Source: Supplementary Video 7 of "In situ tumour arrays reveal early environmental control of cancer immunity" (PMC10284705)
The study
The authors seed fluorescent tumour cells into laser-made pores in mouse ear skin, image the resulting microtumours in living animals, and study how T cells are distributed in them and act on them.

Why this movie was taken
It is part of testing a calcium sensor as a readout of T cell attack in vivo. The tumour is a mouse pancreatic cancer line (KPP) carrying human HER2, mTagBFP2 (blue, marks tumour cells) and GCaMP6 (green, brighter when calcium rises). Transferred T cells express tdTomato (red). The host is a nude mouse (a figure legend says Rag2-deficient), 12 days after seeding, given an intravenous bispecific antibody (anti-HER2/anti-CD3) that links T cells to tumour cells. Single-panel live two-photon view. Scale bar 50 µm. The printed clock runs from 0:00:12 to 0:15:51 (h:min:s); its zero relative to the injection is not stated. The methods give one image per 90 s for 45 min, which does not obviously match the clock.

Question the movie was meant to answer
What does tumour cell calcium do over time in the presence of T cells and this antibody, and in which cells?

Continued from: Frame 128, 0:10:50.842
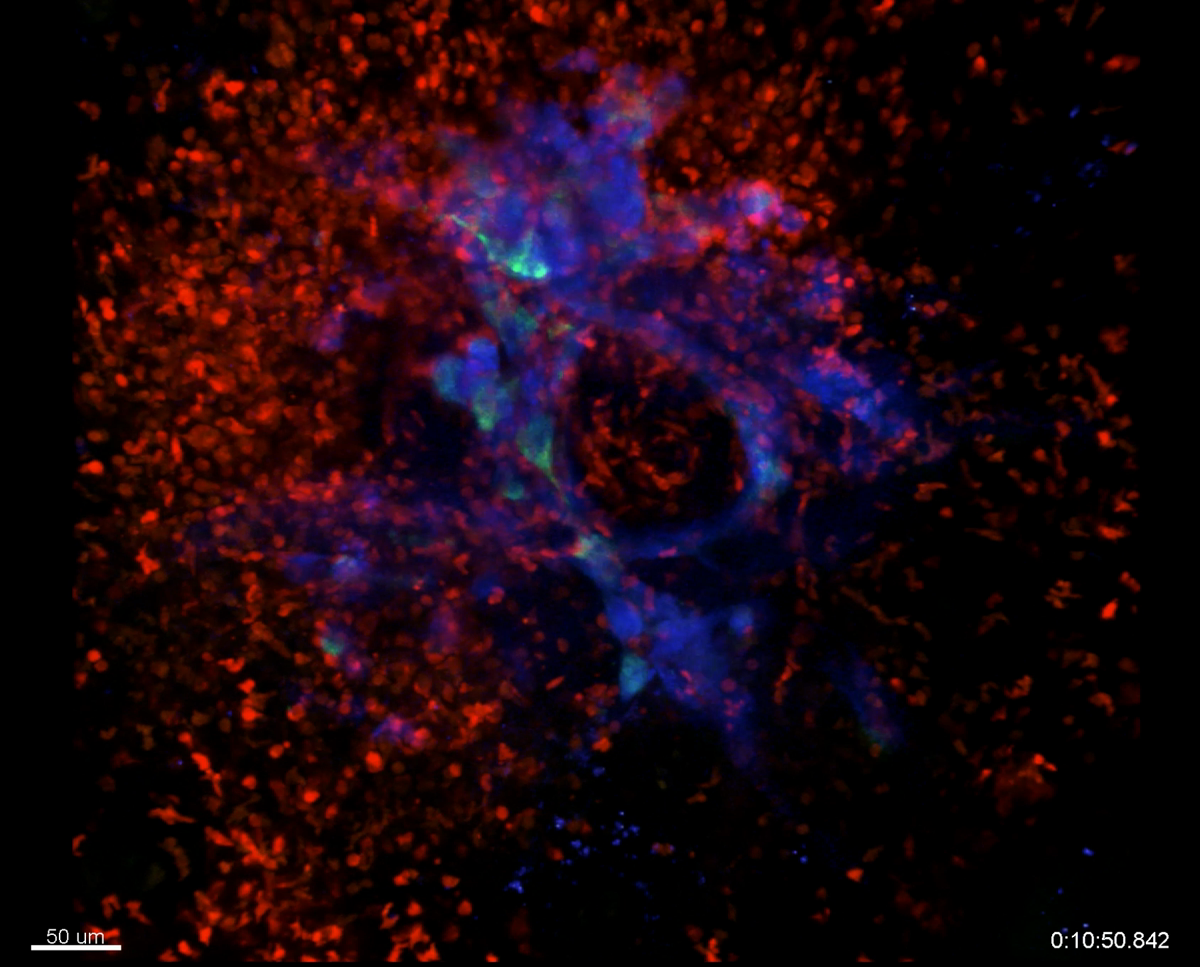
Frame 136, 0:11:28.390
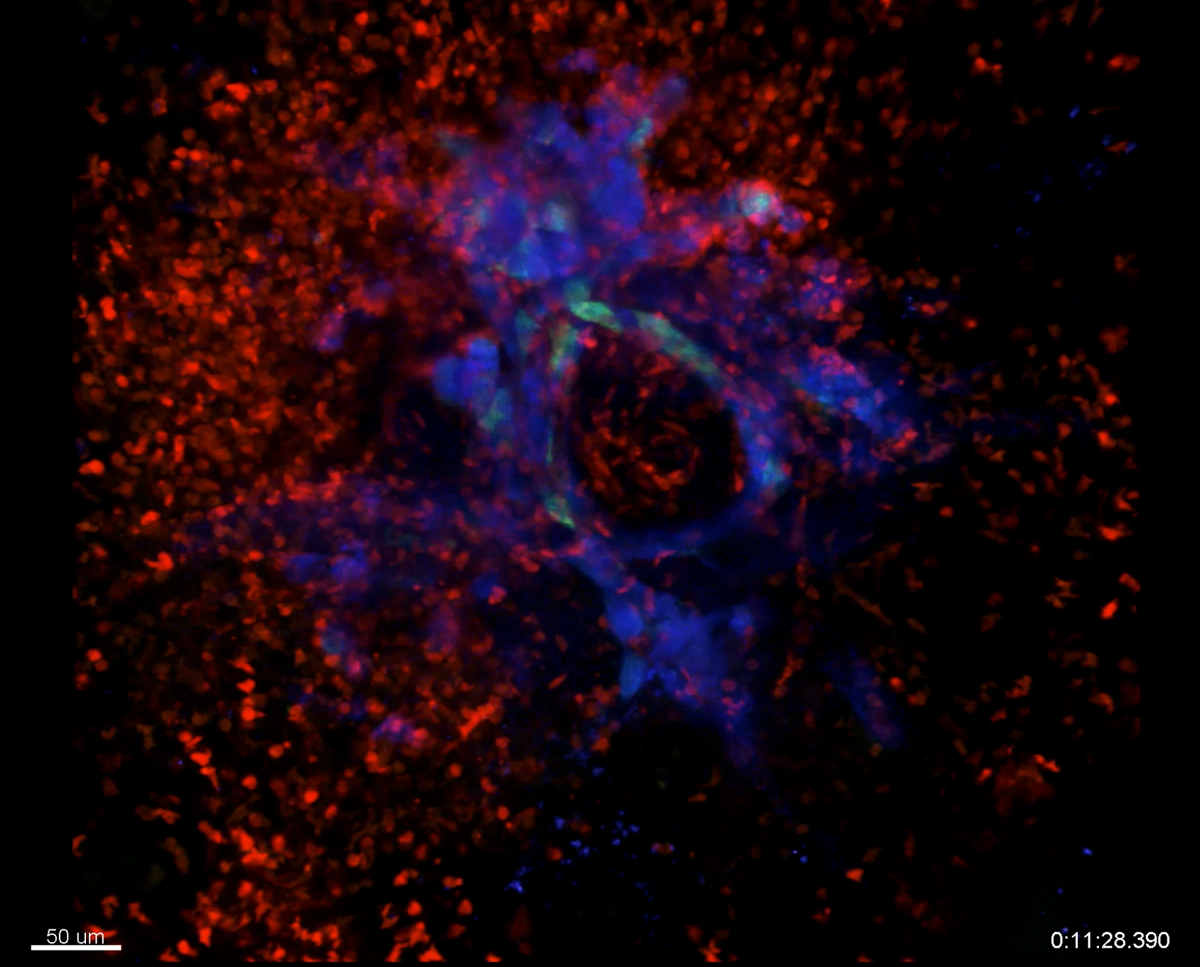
The tumour cells lining the large hollow fire together as the cluster's lower edge recovers. GCaMP6 rises along a long, nearly continuous stretch of the upper rim, and in slender segments down the side facing the smaller hollow to just above the strand junction. The upper rim was quiet one step earlier and active before that, so this is a repeat response. Because the elongated cells lie end to end, coupling or released ATP could synchronise them, but the single step again hides any spread, and a dim gap near the rim's start could be an unlit cell or a nucleus.

The beaded process and its bright group lose their calcium signal together. Nearby tumour cells keep mTagBFP2, which favours a transient rise over lysis, though the process is too thin to confirm it stayed intact. The tapered cell, lower teardrop cell and isolated tumour cell among T cells also dim, while the outlying patch and outer lobe brighten.

T cells shift only locally, with no massing along the rim, so a simultaneous T cell attack seems a less likely explanation for this shared rise, though individual perforin hits remain possible.

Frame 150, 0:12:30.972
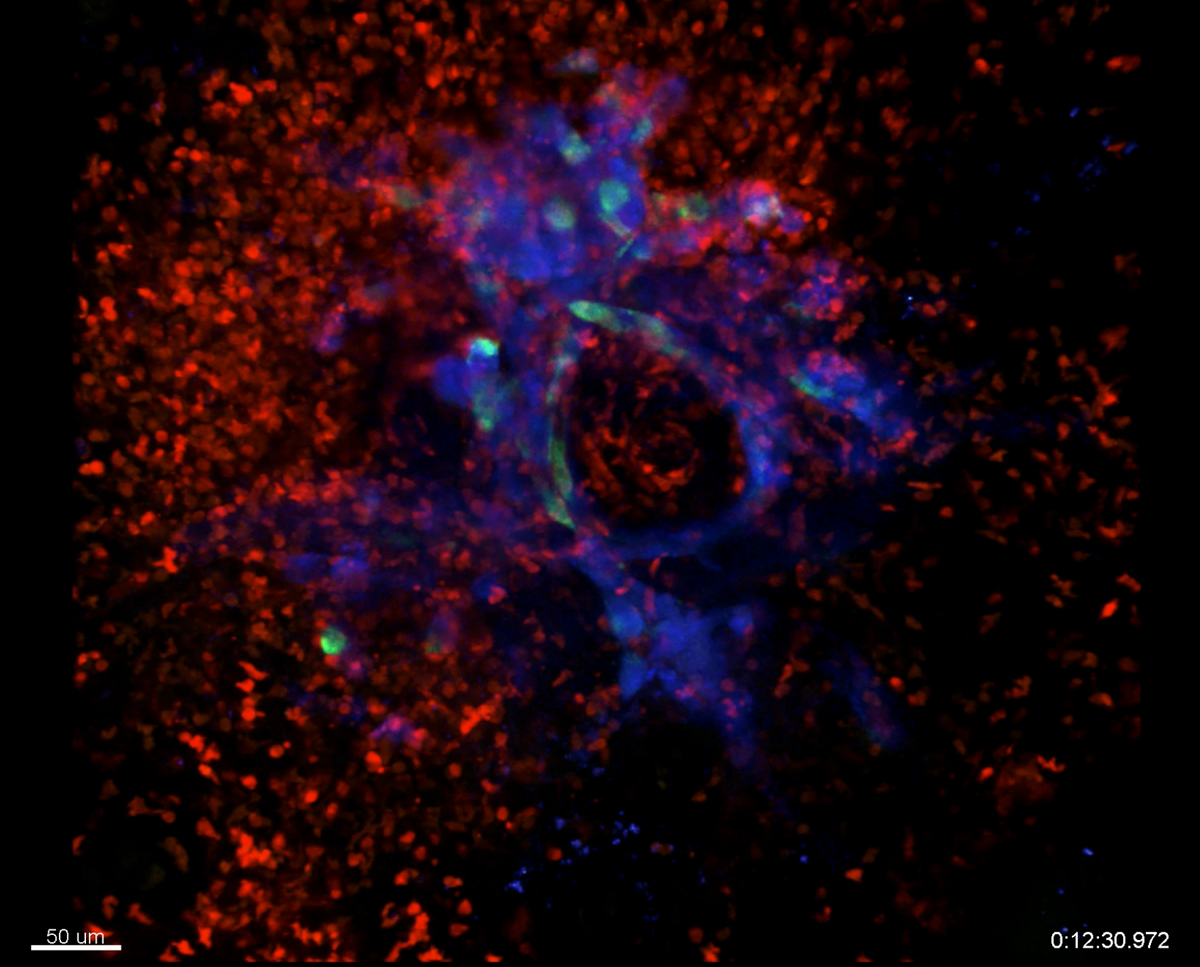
An isolated tumour cell in the T cell-infiltrated tissue undergoes one of the strongest calcium rises here, going from faint to intensely GCaMP6-bright in one step. It is the same cell that fired at 0:00:50, 0:03:45 and 0:10:50, so it has already recovered from several rises. Its rounded outline is intact. T cells sit against its lower and outer edges, where its signal is brightest, so a perforin hit is plausible; they were also there while it was quiet, so contact alone does not set the timing. With no tumour cell clearly firing beside it, relay through gap junctions is unlikely, but intrinsic signalling is not excluded. Whether it recovers is the useful test, since its GCaMP6 signal now largely masks its mTagBFP2.

The rounded cell beside the smaller hollow fires for a sixth time, again at the outer end along which T cells lie, strengthening the case for a recurrent local site of calcium entry or release.

The shared rise around the large hollow partly persists: the start of the upper rim and the side facing the smaller hollow stay bright, while the far side dims. These cells therefore recover at different rates or refired unseen. Separate rounded cells within the main cluster and fine processes at its T cell-facing corner also light. T cells shift only locally.

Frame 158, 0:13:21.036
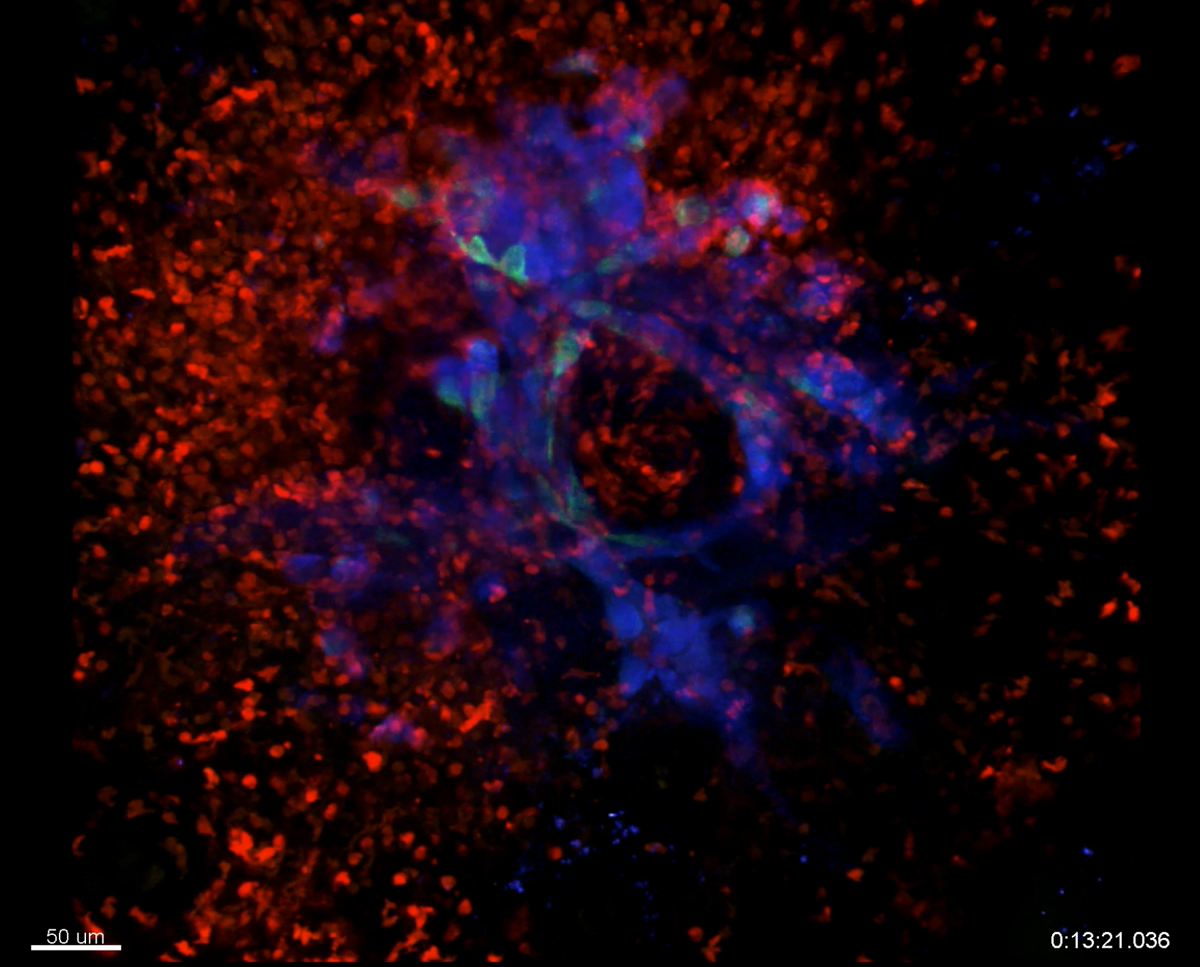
The isolated tumour cell among the T cells passes the recovery test: its intense GCaMP6 signal falls to a faint glow in one step while mTagBFP2 becomes visible again in place. Even this strong rise was therefore not promptly lytic. If perforin caused it, the cell probably resealed its membrane and pumped the calcium out, though delayed death remains possible.

The rounded cell beside the smaller hollow repeats its staged course. Calcium starts as a cap at the outer end, next fills most of the body, then clears as adjoining cells brighten weakly. This supports spread within the cell, but one neighbour was bright before and dimmed in between, so relay to neighbours is unproven.

The separate rounded cells in the main cluster fall quiet, and rim-bright, angular cells fire at its lower edge near the T cell-facing corner, a repeatedly active site. The large hollow's upper rim dims, then partly returns as its lower rim lights. T cells shift only locally, leaving the trigger open.

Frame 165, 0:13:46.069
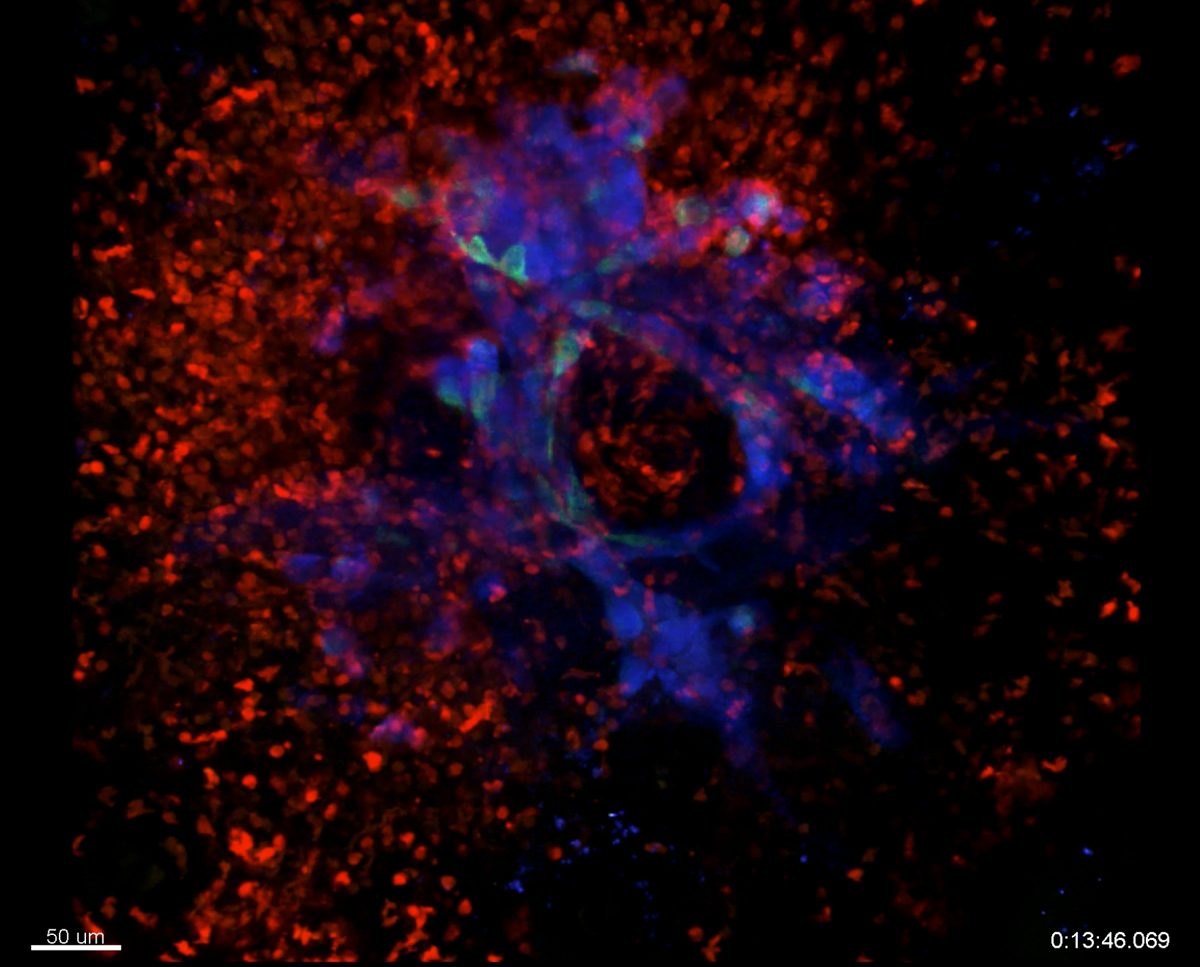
Neither population visibly changes over this interval, so the tumour cells add no evidence of new firing, spread or recovery. GCaMP6 stays raised in the same places: the angular cells at the cluster's lower edge, the start of the large hollow's upper rim, its side facing the smaller hollow and its lower rim. The isolated tumour cell among the T cells and the rounded cell beside the smaller hollow show no further rise or fall.

The T cells also keep their positions and shapes, including the elongated ones within the large hollow. As in the earlier static stretches, this is probably one acquired image held while the clock advances, so the lower-edge rise cannot be called sustained. Nor does the isolated cell's unchanged mTagBFP2 extend the evidence for its survival; delayed death after its strong calcium rise remains possible until a new image arrives.

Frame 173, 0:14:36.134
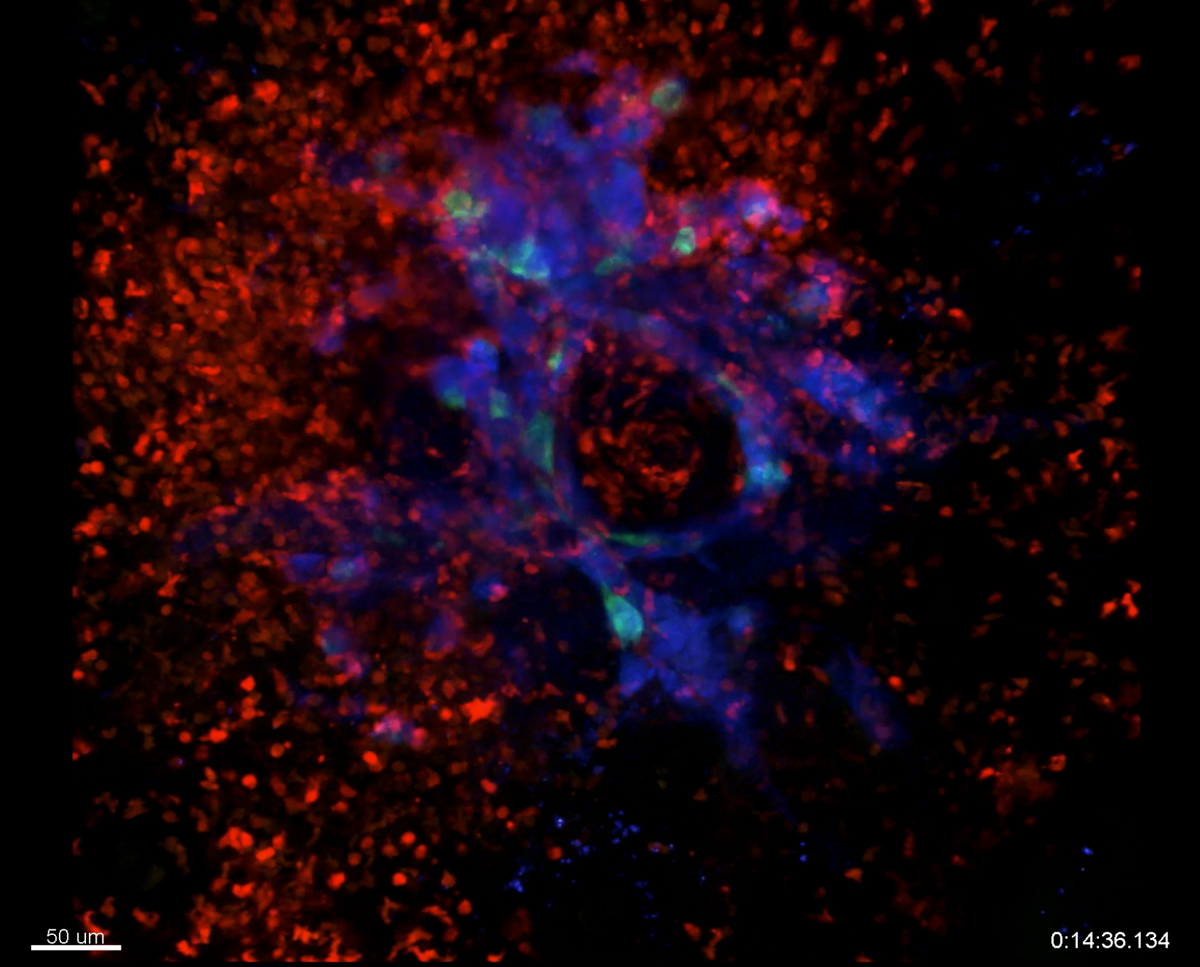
The upper of the two teardrop-shaped tumour cells below the strand junction takes up the strongest calcium signal and holds it across two image changes. It has fired intensely and recovered twice before, at 0:03:45 and about 0:07:43. GCaMP6 first brightens in its body and the strand above, then intensifies in the body and its tapered neck. Its rise may outlast one imaging interval, or it may have dipped unseen. Its smooth, intact outline argues against gross rupture so far.

Elsewhere, the first change lights the large hollow's upper rim, the outer cap of the rounded cell beside the smaller hollow (its seventh episode) and a cell beneath it; all then fade as the large hollow's far side brightens. The isolated tumour cell among the T cells also fires moderately and dims again, so its strongest rise did not stop it signalling. This fits recurrent, recoverable pulses. At the cluster's lower edge, one angular cell dims before the other, then the active area shifts, so these neighbours are not locked in step.

Rim-bright cells now fire in the outer lobe and on the T cell-rich flank. T cells touch or overlap some, so perforin hits are plausible, but only local T cell shifts are visible and intrinsic signalling remains possible.

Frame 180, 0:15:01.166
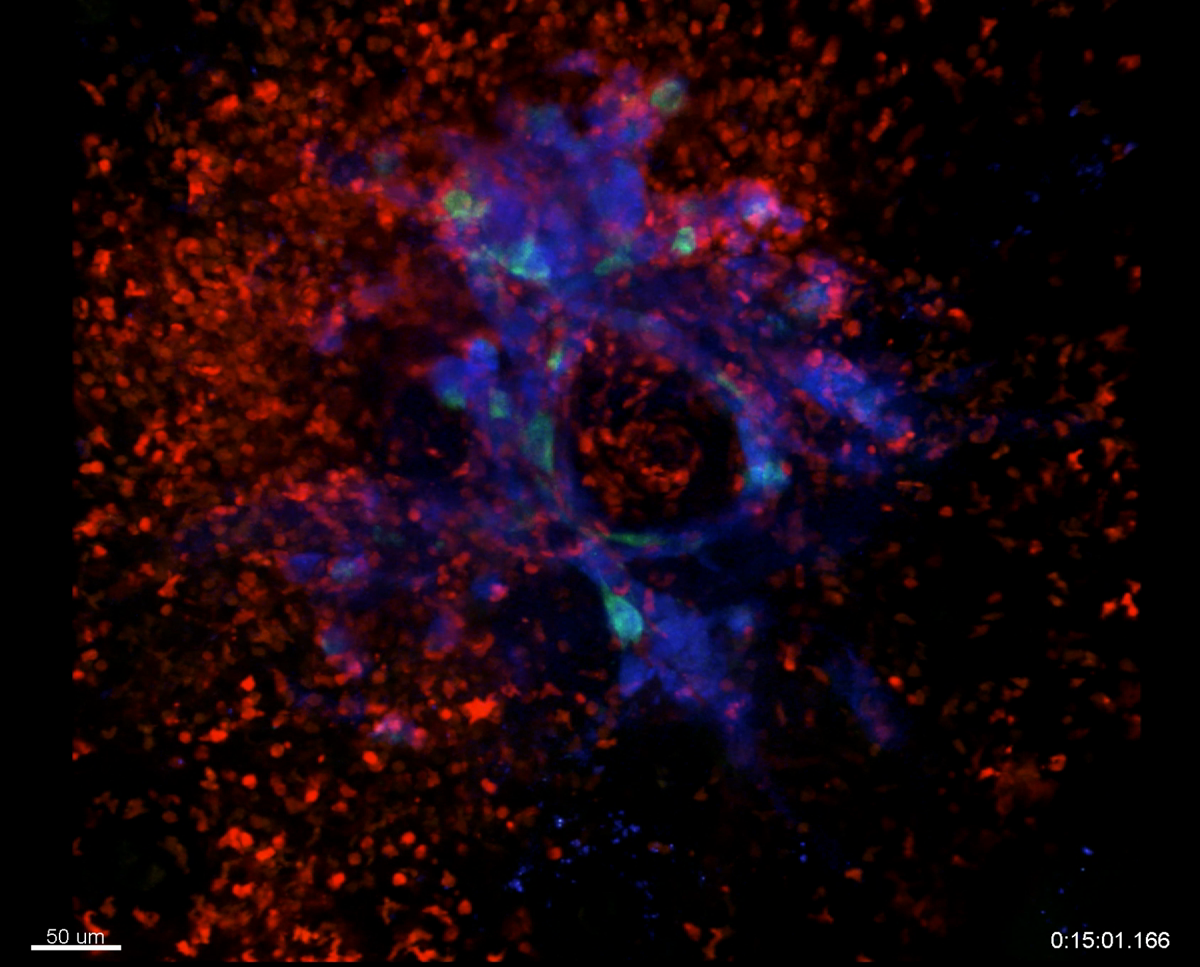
Neither the tumour cells nor the T cells visibly change over this interval, so there is no new evidence of firing, spread or recovery. GCaMP6 stays raised in the same cells: the teardrop-shaped cell and its tapered neck below the strand junction, the rim-bright cells in the outer lobe and on the T cell-rich flank, the cluster's lower edge and the far side of the large hollow. T cells also hold their positions and shapes, including those within the large hollow.

As in the earlier static stretches, this is probably one acquired image held while the clock advances. The teardrop cell's high calcium therefore still rests on two successive images, and its intact outline here adds nothing about survival. The next new image should show whether it clears its calcium, as the isolated tumour cell among the T cells did, or stays loaded, which would make lasting membrane damage more plausible.

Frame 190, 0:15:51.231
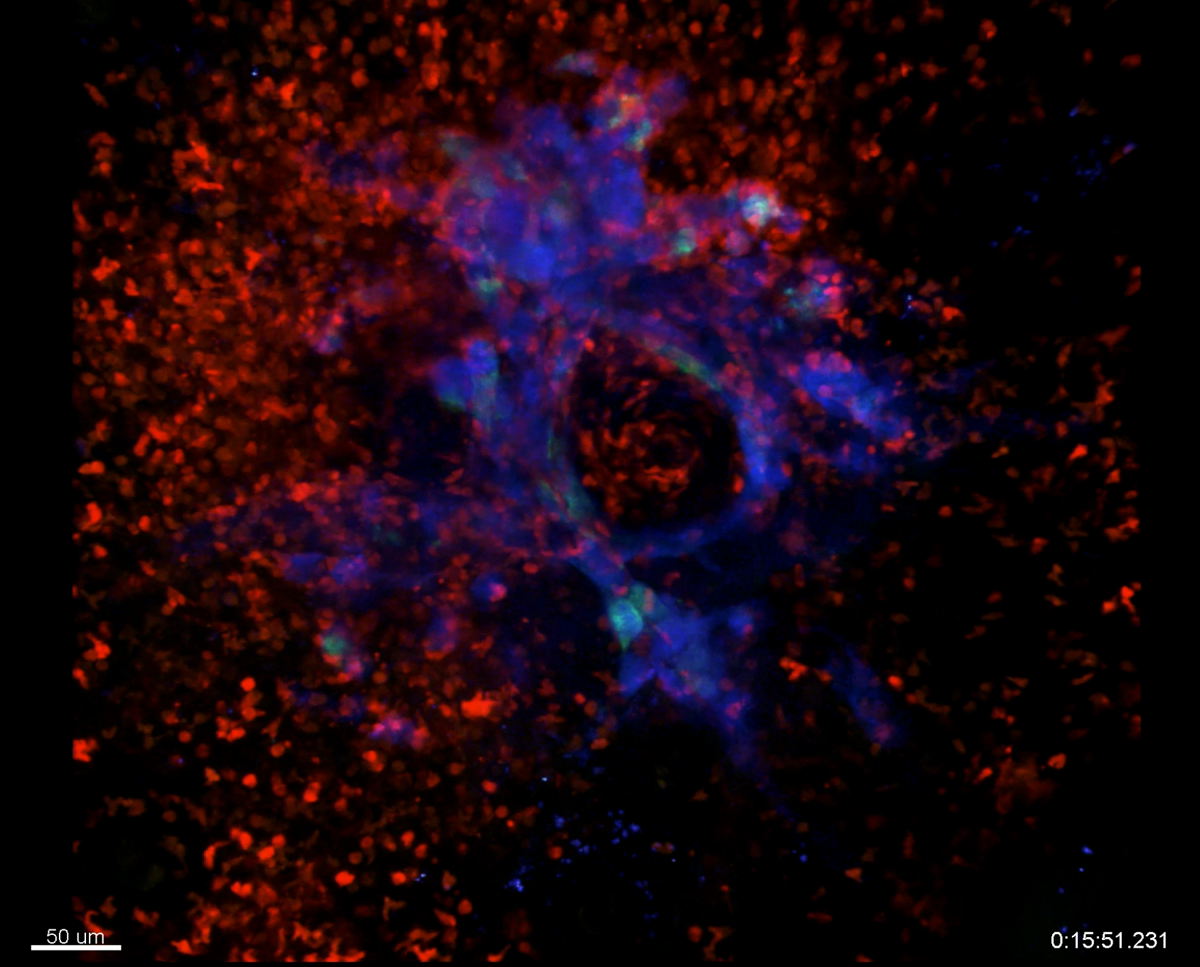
The upper teardrop-shaped tumour cell below the strand junction begins to clear its calcium, then rises again with a neighbour. At the first image change its neck goes dark and its body dims but keeps mTagBFP2. At the next, its GCaMP6 signal recovers and an adjoining rounded cell lights. This argues against progressive calcium overload from unrepaired membrane damage, and the paired rise could reflect coupling or a shared trigger.

The cluster's lower edge also falls quiet. Beside the smaller hollow, the rounded cell fires at its outer cap for an eighth time, then activity moves to the group's inner and lower sides. The large hollow's upper rim brightens, then partly dims. The isolated tumour cell among the T cells, intensely bright at 0:12:30, rises again in two steps, brightest on its T cell-contacting side, and a cell in the outlying patch fires and dims. Both have T cells touching or overlapping them, so perforin hits are plausible.

By the end, the cells followed most closely have pulsed and retained their marker. In the companion movie of this same tumour, whose caption lists T cells but no antibody, new rises are roughly five times rarer, which favours antibody-directed T cell hits over purely intrinsic signalling as the main driver. One tumour, with the order of the two recordings unstated, cannot prove it, and no single rise can be assigned to a perforin hit.

